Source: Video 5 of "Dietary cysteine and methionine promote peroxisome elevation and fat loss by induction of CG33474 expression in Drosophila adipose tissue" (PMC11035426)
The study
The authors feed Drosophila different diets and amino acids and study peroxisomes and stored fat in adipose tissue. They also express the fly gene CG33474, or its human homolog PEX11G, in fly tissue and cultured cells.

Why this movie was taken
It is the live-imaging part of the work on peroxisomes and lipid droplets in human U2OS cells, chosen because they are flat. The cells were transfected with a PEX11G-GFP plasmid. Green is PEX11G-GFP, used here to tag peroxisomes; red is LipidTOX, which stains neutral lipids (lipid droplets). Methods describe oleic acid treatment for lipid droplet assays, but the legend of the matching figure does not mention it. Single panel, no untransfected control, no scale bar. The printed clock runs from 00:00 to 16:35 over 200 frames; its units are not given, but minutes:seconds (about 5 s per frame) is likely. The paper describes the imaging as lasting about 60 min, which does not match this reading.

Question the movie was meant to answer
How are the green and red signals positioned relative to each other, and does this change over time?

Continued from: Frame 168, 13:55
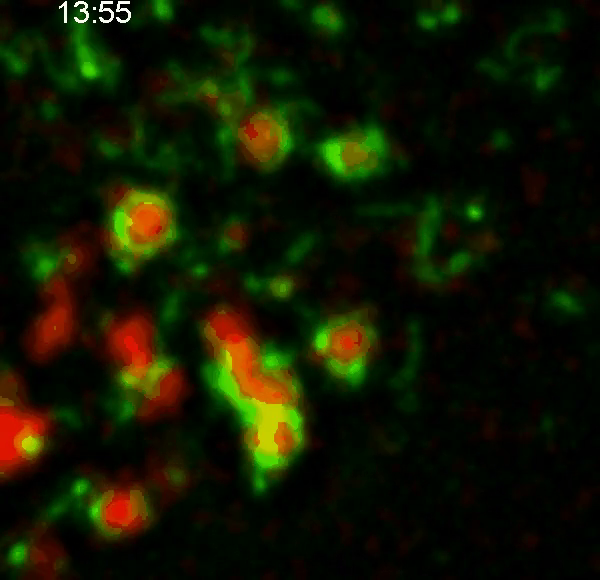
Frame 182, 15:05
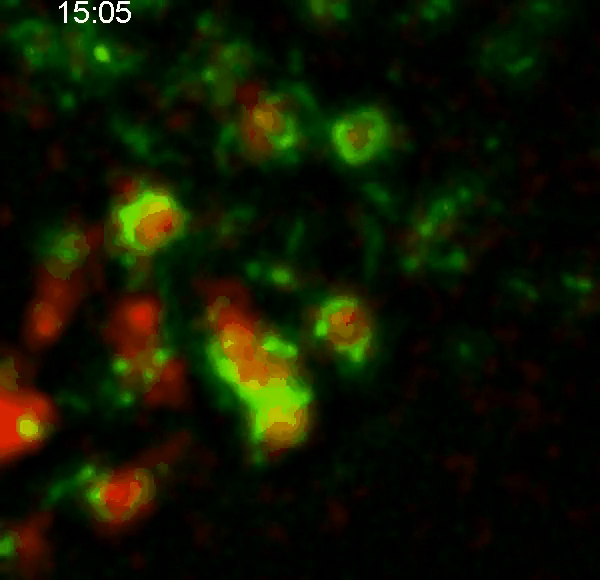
The cluster's PEX11G membrane draws up between its two droplets while keeping hold of both. At 14:05 a spur juts from the upper cup toward the small lipid bodies; by 14:20 a strand lies along the cup's flank instead, and by 14:40 that flank carries a thick band. The spur was probably folded back onto the coat, another reversible extension. Below, PEX11G covers most of the lower lipid at 14:20, but from 14:40 lipid bulges from the far end, leaving a dense saddle between the droplets. This lasts longer than the recent side-to-side rocking, so the coat may have slid, though tilt remains possible.

The bridge from the upper droplet to its partner is visible again at 14:20–14:50, then unclear; by 15:05 the partner is a compact closed ring around faint lipid, so coat and bridge can change independently. The hook opens by 14:30 and looks fragmented by 15:05, yet faint lipid signal remains beside it, so its breaking up does not show that the contact ended. The large droplet's cap and docked edge punctum persist.

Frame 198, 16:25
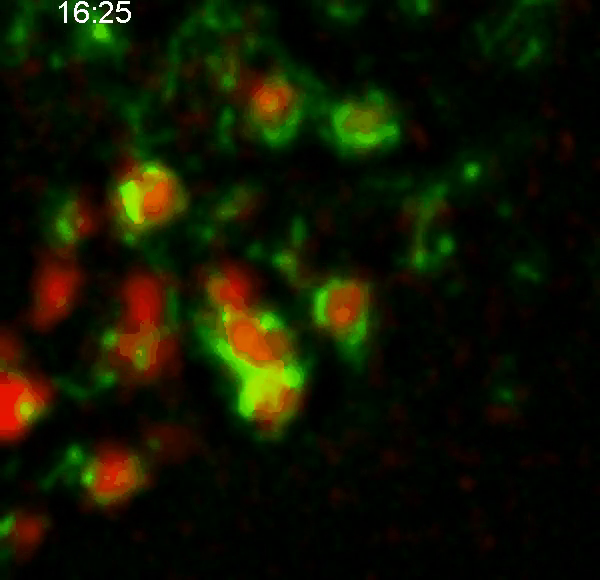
The PEX11G membranes end this stretch on the lipid partners they have held for most of the movie, still reshaping around them. In the cluster, the dense saddle between the two droplets persists through 16:25, while the lower lipid shifts from the far end to one flank, so the junction holds as the droplet rocks or its coat slides. PEX11G also lies in the notch between the cupped upper lipid and the sparsely coated lipid above, favouring separate droplets over a fused one.

The large droplet's cap becomes a straighter band on its usual flank with a thin rim opposite. The ring beside the cluster gathers a thick crescent facing the cluster, with a tail below. The upper droplet's partner changes from a closed ring to a broader, lobed one.

Among the small lipid bodies, one PEX11G spot stays over the lipid and two puncta stay on the flank, while the puncta on the opposite side fade. Overlap in one plane cannot show whether the central spot is docked or lies above or below the droplets. Dispersed PEX11G bodies keep rearranging. Durable attachment is therefore well supported, but without a control, overexpressed PEX11G could be promoting it.

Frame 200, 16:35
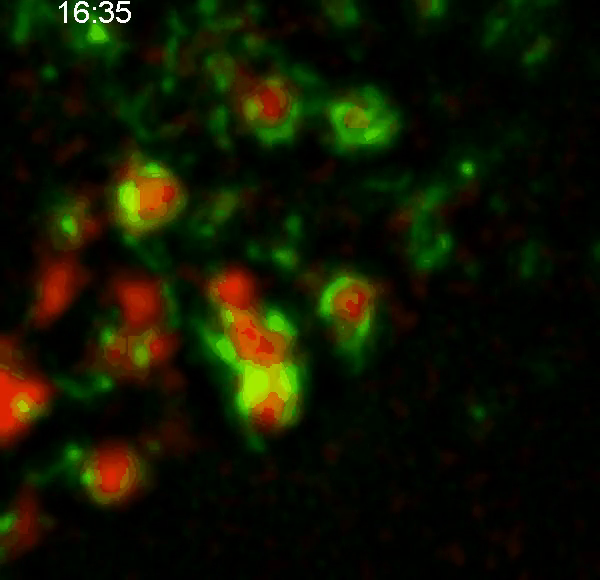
The PEX11G membranes finish the movie on their established lipid partners, with only small rearrangements in these last steps. In the cluster, the saddle still joins the two droplets, while the lower lipid moves from one flank back to the far end with PEX11G along both sides, as expected if the droplet rocks inside a cup. The neighbouring ring's crescent extends over the top of its lipid and keeps its tail. The large droplet's cap and the edge droplet's docked punctum also remain.

Among the small lipid bodies, the central PEX11G spot stays put as the lipid around it resolves into two spots, so it probably sits in or over the gap between them. Away from the large droplets, the hooked PEX11G body curls further toward a loop, with faint lipid signal still beside its shaft, showing that a membrane can keep reshaping next to lipid.

Across the movie, selected droplets keep PEX11G partners while the coats reshape. Reversible tubules favour peroxisomal membrane, but a second peroxisome marker would be needed to exclude mislocalised PEX11G, and nothing here measures lipid transfer or consumption.

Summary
Lipid droplets store neutral lipid, and peroxisomes oxidise some fatty acids. From other work, the two organelles meet at tethered contacts, such as LD-bound M1 spastin holding peroxisomal ABCD1 (PMC7344225), and PEX11 proteins shape peroxisomal membrane. At 00:00, PEX11G membranes already formed caps and rings around some droplets, while other puncta and tubules lay free. The large droplet kept a cap to 16:35, though the cap swung through a quarter to a third of a turn and closed into a ring at 03:50–04:20. The edge lipid body kept one docked punctum, and a coated droplet that drifted into view by 02:20 stayed coated. The neighbouring ring alternated between patchy and nearly complete; at 10:15–10:35 its lipid moved ahead of part of the coat, which gathered around it again by 10:55.

The cluster changed most. An S-shaped band clasped two droplets at 04:50, a tubule extended by 07:20 and shortened by 07:40, and a dense saddle joined the droplets from 14:40. A spur from the upper droplet grew across to its partner at 05:25–05:50. Brief losses of rims at 06:25–06:30, 06:50–06:55 and 08:40 were focus shifts. Most structures drifted together, so shared movement is weak evidence of tethering; persistence through reshaping is stronger.

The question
The movie answers this partly. PEX11G lies mainly at droplet edges, as caps, crescents and rings around LipidTOX cores, with one-sided or little coverage on other droplets and many membranes away from lipid. 00:00, 04:50, 12:15 and 16:35 show this best. About 62–67% of PEX11G signal above background lay on or close to lipid throughout, against 14–17% when the lipid map was displaced, so association is far above chance and does not rise or fall. Partnerships mostly persist while coverage shifts. Even sites that looked transient, near 03:25, 08:05 and 14:30, kept PEX11G beside lipid after the membrane changed shape; bridges between coated bodies came and went.

A single plane cannot separate wrapping from vertical overlap. Without a second peroxisome marker or an untransfected control, peroxisome identity and the effect of extra PEX11G remain open, as does lipid transfer. The uncertain clock leaves contact lifetimes unscaled.

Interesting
First, neighbouring droplets differ persistently. The lipid body below the large droplet stays nearly bare, with at most PEX11G at one end, while others remain coated. Droplet surface proteins or lipid composition may set docking. I am confident of the difference in this plane, but not of its cause. Z-stacks with perilipin and candidate tether labels, plus tether knockdown, could test it.

Second, the cluster's coat appears to extend and withdraw tubules (07:00–07:40, 08:35–10:00), and the second lengthened from a spur already present. Droplet-bound peroxisomes may probe for other partners. Confidence is moderate, because separate peroxisomes could dock end-on. Use a matrix marker such as mCherry-SKL, photobleaching to test continuity, and nocodazole to test microtubule dependence.

Third, PEX11G bridges paired droplets as a band at 04:50 and a saddle after 14:40. It might hold droplets together or simply fill the gap between them. The arrangement is clear, but a linking role is speculative. Correlative electron microscopy would resolve the membranes; comparing droplet separation after PEX11G knockdown or at endogenous expression would test function.

